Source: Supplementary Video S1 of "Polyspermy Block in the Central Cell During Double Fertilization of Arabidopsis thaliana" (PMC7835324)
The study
In flowering plants a pollen tube delivers two sperm cells, one for the egg cell and one for the central cell of the ovule. The authors aim a femtosecond pulse laser at the nucleus of single cells inside living ovules, then film fertilization, to ask how each female gamete takes up sperm.

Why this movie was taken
It tests the laser method on an egg cell, before any pollen tube arrives. The ovule carries H2B-GFP (green, nuclei of female gametophyte cells, which include the egg cell, central cell and synergid cells), shown over a grey transmitted-light (DIC) image. The line also carries a tdTomato plasma-membrane marker, apparently not displayed here. The red circle marks the region irradiated at 880 nm, on the egg cell nucleus; the white arrowhead points to the egg cell membrane. Single panel; the first frame is labelled "Before", then images were acquired at 10 s intervals up to 130 s after irradiation. Scale bar 20 µm.

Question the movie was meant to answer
What, if anything, changes in the targeted cell and in the cells around it after irradiation?

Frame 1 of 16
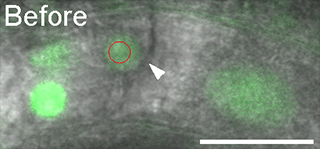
The mature female gametophyte is waiting for a pollen tube, its cells lined up along the tube's path inward. The two nuclei at one end most likely belong to the synergids, which attract and receive the tube at the micropyle. The egg cell's round nucleus, about 6 µm across, lies some 13 µm farther in, close to the egg's inner boundary, as expected for an egg polarized with its nucleus at the chalazal end (PMC11828830). The much larger central cell nucleus lies farther in still. That size fits a nucleus formed by fusion of two polar nuclei. One sperm normally fertilizes the egg to make the embryo, and the other fertilizes the central cell to make endosperm.

H2B-GFP sits in chromatin, so it reports where each nucleus is and whether its histones stay in place. It is intense in one synergid and weaker in the other, the egg and the central cell, which may reflect expression, chromatin density or focal depth.

The egg's boundary with the central cell shows in DIC as a smooth, dark curve bulging toward the central cell. This interface is no ordinary wall: it is irregular and in places discontinuous, with the two membranes in close contact (PMC11828830), so its shape should depend strongly on egg turgor and membrane integrity. The laser will target a spot within the egg nucleus, testing whether damage stays in that cell. For now the egg appears intact, with a discrete nucleus and its neighbours undisturbed.

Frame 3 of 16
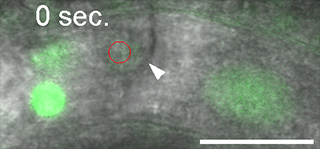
The egg nucleus has lost most of its H2B-GFP signal by the first image after irradiation, while both synergid nuclei and the central cell nucleus keep their signal and shape. The femtosecond pulses have therefore acted on the egg without visibly affecting its neighbours, as expected if multiphoton absorption is largely confined to the focus.

The simplest explanation is that GFP was bleached or destroyed. Chromatin damage may accompany this, but lost fluorescence alone cannot show that DNA broke or histones left. Roughly a sixth of the displayed signal remains, as a faint uneven patch heavier on the side toward the central cell, and the dimming reaches beyond the roughly 4 µm target. Light spread around the focus is the likelier reason, because photobleached H2B-GFP refills over hours in other cells, with at most about 1% of it freely diffusing (PMC4169462).

The egg's boundary still bulges smoothly toward the central cell, so the egg shows no collapse yet. Nuclear injury and loss of turgor are separable here: the nucleus is hit first, and whether the membrane later fails remains open.

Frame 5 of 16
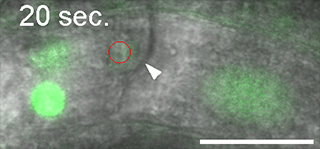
The egg cell has begun to give way on the side facing the central cell. Its boundary draws back slightly toward the damaged nucleus, by roughly 0.3 µm over 20 s, and runs more obliquely across the embryo sac instead of bulging as fully. The central cell nucleus shifts the same way by a similar amount, roughly 0.3 µm, while the brighter synergid nucleus and the surrounding ovule tissue stay within 0.05 µm. Drift of the whole ovule therefore does not easily explain the retreat, though a small focal change could alter the membrane's outline.

The egg is probably starting to lose turgor. If the pulses also injured its membranes, solutes and water could leak out, and the still-pressurized central cell would push the thin interface inward, perhaps carrying its nucleus along. Active contraction is possible but less likely, and the movie does not measure pressure or permeability.

A little H2B-GFP signal comes back in the egg nucleus, from about 17% to 23% of the original. GFP can leave a dark state within seconds, whereas bleached H2B is replaced over hours (PMC4169462), so this is probably fluorophore switching or a focus change and not new histone. The neighbouring nuclei keep their signal, so visible damage remains confined to the egg.

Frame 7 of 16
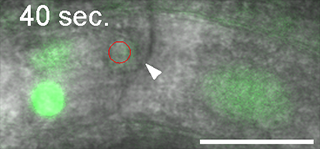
The egg cell changes little between 20 and 40 s. Its front facing the central cell stays close to where it was, and the flank running back toward the synergids looks fainter in DIC, with no clear further retreat. The egg has therefore not burst. If it is losing turgor, the loss is slow or partial, as a small leak or a resealed membrane might allow. The fainter flank could mean the membrane is tilting or that the refractive index is evening out across it, but a slight focus change would look the same.

H2B-GFP does not return to the egg nucleus, which is expected because newly made histone could not replace bleached GFP in seconds. Both synergid nuclei and the central cell nucleus keep their signal; small changes in the dimmer synergid's outline are within frame-to-frame noise. A small round body in the central cell's cytoplasm near the egg is no longer visible, perhaps carried out of focus by ordinary organelle movement.

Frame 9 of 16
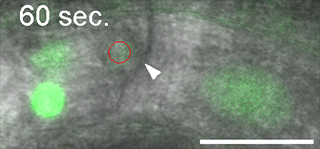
The egg cell starts to give way again after a pause. Its boundary with the central cell hardly moves up to 50 s, then draws back toward the irradiated nucleus by roughly 0.3 µm in the next 10 s. The flank running back toward the synergids is visible again as a thin, fairly straight oblique line. Its earlier fading was therefore probably a change in focus or tilt, not loss of the membrane or mixing across it.

The residual H2B-GFP patch in the egg nucleus shifts away from the central cell by a similar distance, up to about 0.4 µm over the 20 s. The faint signal makes this less certain, but it suggests that egg contents are being displaced along with the boundary. The surrounding ovule tissue moves less than 0.1 µm, so drift accounts for little of it.

A straighter flank and a retreating front would fit an egg that is losing pressure and bulging less into the central cell. A large membrane rupture would probably have collapsed this small cell within a minute, so a small leak remains more likely, though it is not measured here.

The egg nucleus gains no further H2B-GFP. Both synergid nuclei and the central cell nucleus keep their signal, with no visible sign that injury has spread by 60 s.

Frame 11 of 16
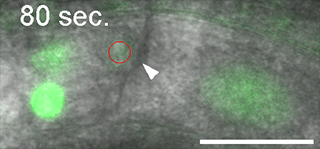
The egg cell gives way fastest in this interval. Its front retreats at a fairly even pace, roughly 0.2–0.5 µm in each 10 s depending on where along the boundary it is followed, and by 80 s lies about 0.4–0.9 µm closer to the irradiated nucleus. The part beside that nucleus, nearly upright before, now slants into the flank, so the egg bulges less into the central cell. The central cell nucleus, the brighter synergid nucleus and the surrounding tissue move by about 0.1 µm or less, which argues against whole-ovule drift, although the front's broader dark band suggests the interface is also tilting through the focal plane.

Continued turgor loss is the likeliest cause, with the central cell pushing the thin interface inward. The uneven pace since irradiation could mean that a leak is widening, or that the interface yields once pressure has fallen far enough. This makes lasting membrane resealing less likely.

The residual H2B-GFP patch in the egg nucleus shifts a further 0.3 µm or so away from the central cell without gaining total signal, so the nucleus is probably being carried or squeezed along. The dimmer synergid nucleus brightens by about a tenth, which more likely reflects a slight movement through focus than a quick gain of histone. No neighbouring nucleus loses signal, so visible damage still stays within the egg.

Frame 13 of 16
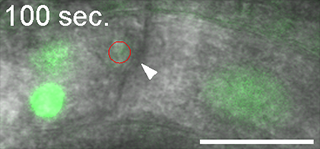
The egg cell nearly holds the shape it had reached by 80 s and gives way only slightly more. Its front moves perhaps 0.2 µm closer to the irradiated nucleus, which is near the limit of what can be resolved. The front does not spring back, so the retreat up to 80 s was probably a real displacement and not just a passing focus change.

The slowing suggests that pressures across the thin interface are close to balance for now. A partly deflated egg could rest against the central cell until further leakage lets it yield again. Slow leakage remains a guess, since neither pressure nor permeability is measured.

The residual H2B-GFP in the egg nucleus does not increase overall. Its patch now lies roughly 1 µm farther from the central cell than just after irradiation and looks more compact, as if the nucleus had been displaced and perhaps squeezed or condensed with the retreating front, though a small focus change could also narrow it. The dimmer synergid nucleus stays slightly brighter than before and its outline shifts a little, which fits movement through focus. The brighter synergid and central cell nuclei show no loss, so there is no clear sign of injury spreading by 100 s.

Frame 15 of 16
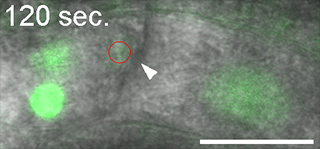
The egg cell is holding its partly deflated shape, with no measurable further retreat of its front from 100 to 120 s. The front stays where it was beside the irradiated nucleus, neither springing back nor collapsing. Pressures across the interface with the central cell are therefore probably near balance. Either leakage has become very slow or the membrane has partly resealed, so my 80 s note was too quick to play down resealing. Stable shape alone does not show that the egg is alive, because a dying cell could also rest in this position.

The flank toward the synergids becomes fainter and more diffuse, most likely through tilt or focus, since it faded and returned earlier.

The faint H2B-GFP patch in the egg nucleus neither grows in total signal nor moves further. The dimmer synergid nucleus continues to brighten and is now about 30% above its level before irradiation. That rise began at 70 s; slight movement of this nucleus toward focus is the likeliest reason, since a histone marker should not accumulate so fast, though a change in its chromatin cannot be excluded. The brighter synergid and central cell nuclei persist, so visible damage remains confined to the egg at two minutes.

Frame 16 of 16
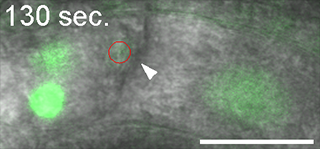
The egg cell ends the recording partly deflated but not collapsed. Between 120 and 130 s, its front shows no retreat beyond the resolution limit. The flank toward the synergids is a little easier to follow again, which supports tilt or focus as the reason it faded, so the egg and central cell probably remain separate.

Across the movie, the egg lost most of its nuclear H2B-GFP at once, while its boundary gave way later and unevenly, fastest between 50 and 80 s. That delay fits gradual turgor loss through a limited leak better than immediate rupture, but pressure and permeability were never measured. About a fifth of the nuclear signal remains, with no sustained recovery after the first 20 s, and this faint patch has moved about 1 µm away from the central cell along with the front. Bleaching still cannot be separated from chromatin damage.

Both synergid nuclei and the central cell nucleus keep their H2B-GFP, so visible injury stays within the egg for 130 s. The ovule tissue around them has crept by up to 0.3 µm in the direction of the retreat, too little to account for all of it. Nuclear signal alone does not prove that these neighbours still function, and the egg's eventual fate lies beyond this recording.

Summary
The egg cell sits between the synergids, which receive the pollen tube, and the central cell, with a thin, deformable interface separating it from the central cell. Before irradiation its nucleus carries H2B-GFP and its front bulges toward the central cell. By the first post-irradiation image about five sixths of the nuclear signal is gone. It rises slightly by 20 s, to about a fifth of the original, then stays level to 130 s, so the fluorophore was probably bleached or destroyed, with or without chromatin damage. The front yields unevenly: about 0.3 µm by 20 s, almost nothing to 50 s, fastest from 50 to 80 s, slightly more to 100 s, then almost nothing. In total it retreats about 1–1.8 µm, depending on where it is followed, and its flank straightens; up to 0.3 µm of this is shared by the surrounding tissue. The faint remaining egg nuclear signal moves about 1 µm the same way, which supports a real displacement beyond a DIC focus change. Gradual turgor loss through a limited leak, with the central cell pushing inward, is the likeliest cause, but pressure was not measured. Both synergid nuclei and the central cell nucleus persist.

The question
The targeted egg cell loses most of its nuclear H2B-GFP and then partly deflates, while its neighbours show no comparable damage. The movie answers the question partly. Loss of nuclear signal is clear from frame 1 against frames 3 and 5. Boundary retreat is clear when frame 1 is compared with frames 13 and 16, and most of it falls between frames 8 and 11. The synergid and central cell nuclei keep their signal through frame 16, which supports a cell-specific effect, although the brighter synergid is saturated in the display, so a modest change there would be hidden. In a second irradiated ovule from the same study, filmed with the membrane marker, the egg boundary nearest the targeted nucleus also draws in, by about 0.75 µm between 10 and 130 s, while neighbouring nuclei persist. The movie does not show whether DNA broke, the membrane leaked, the egg died or the neighbours still function, and it has no unirradiated control.

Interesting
The egg yields after the nuclear signal is lost, and with a pause between 20 and 50 s. This could mean a small leak that widens and later partly reseals, or an interface that resists until pressure falls. Confidence is good for the retreat and moderate for the pause. Faster 3D imaging of the tdTomato membrane marker, with a membrane-impermeant dye and cytoplasm-targeted or sham controls, would test it.

The central cell nucleus moves about 0.5 µm toward the egg. Nearly 0.3 µm of this comes in the first 20 s, when the surrounding tissue is almost still and the egg front retreats by a similar amount; most of the rest matches later tissue drift. The central cell may expand as the egg yields, carrying its nucleus along. Confidence is moderate for the early shift and low for the cause. Tracking in 3D in irradiated and sham ovules would test it.

The dimmer synergid nucleus gains about a third in displayed H2B-GFP, mostly from 70 s on. Slow movement into focus is the likeliest cause, but a change in its chromatin is possible. Focal depth could also explain part of the strong difference between the two synergid nuclei before irradiation. Confidence is good for the rise and low for the cause. Z-stacks over time with a synergid marker and a viability dye would help.

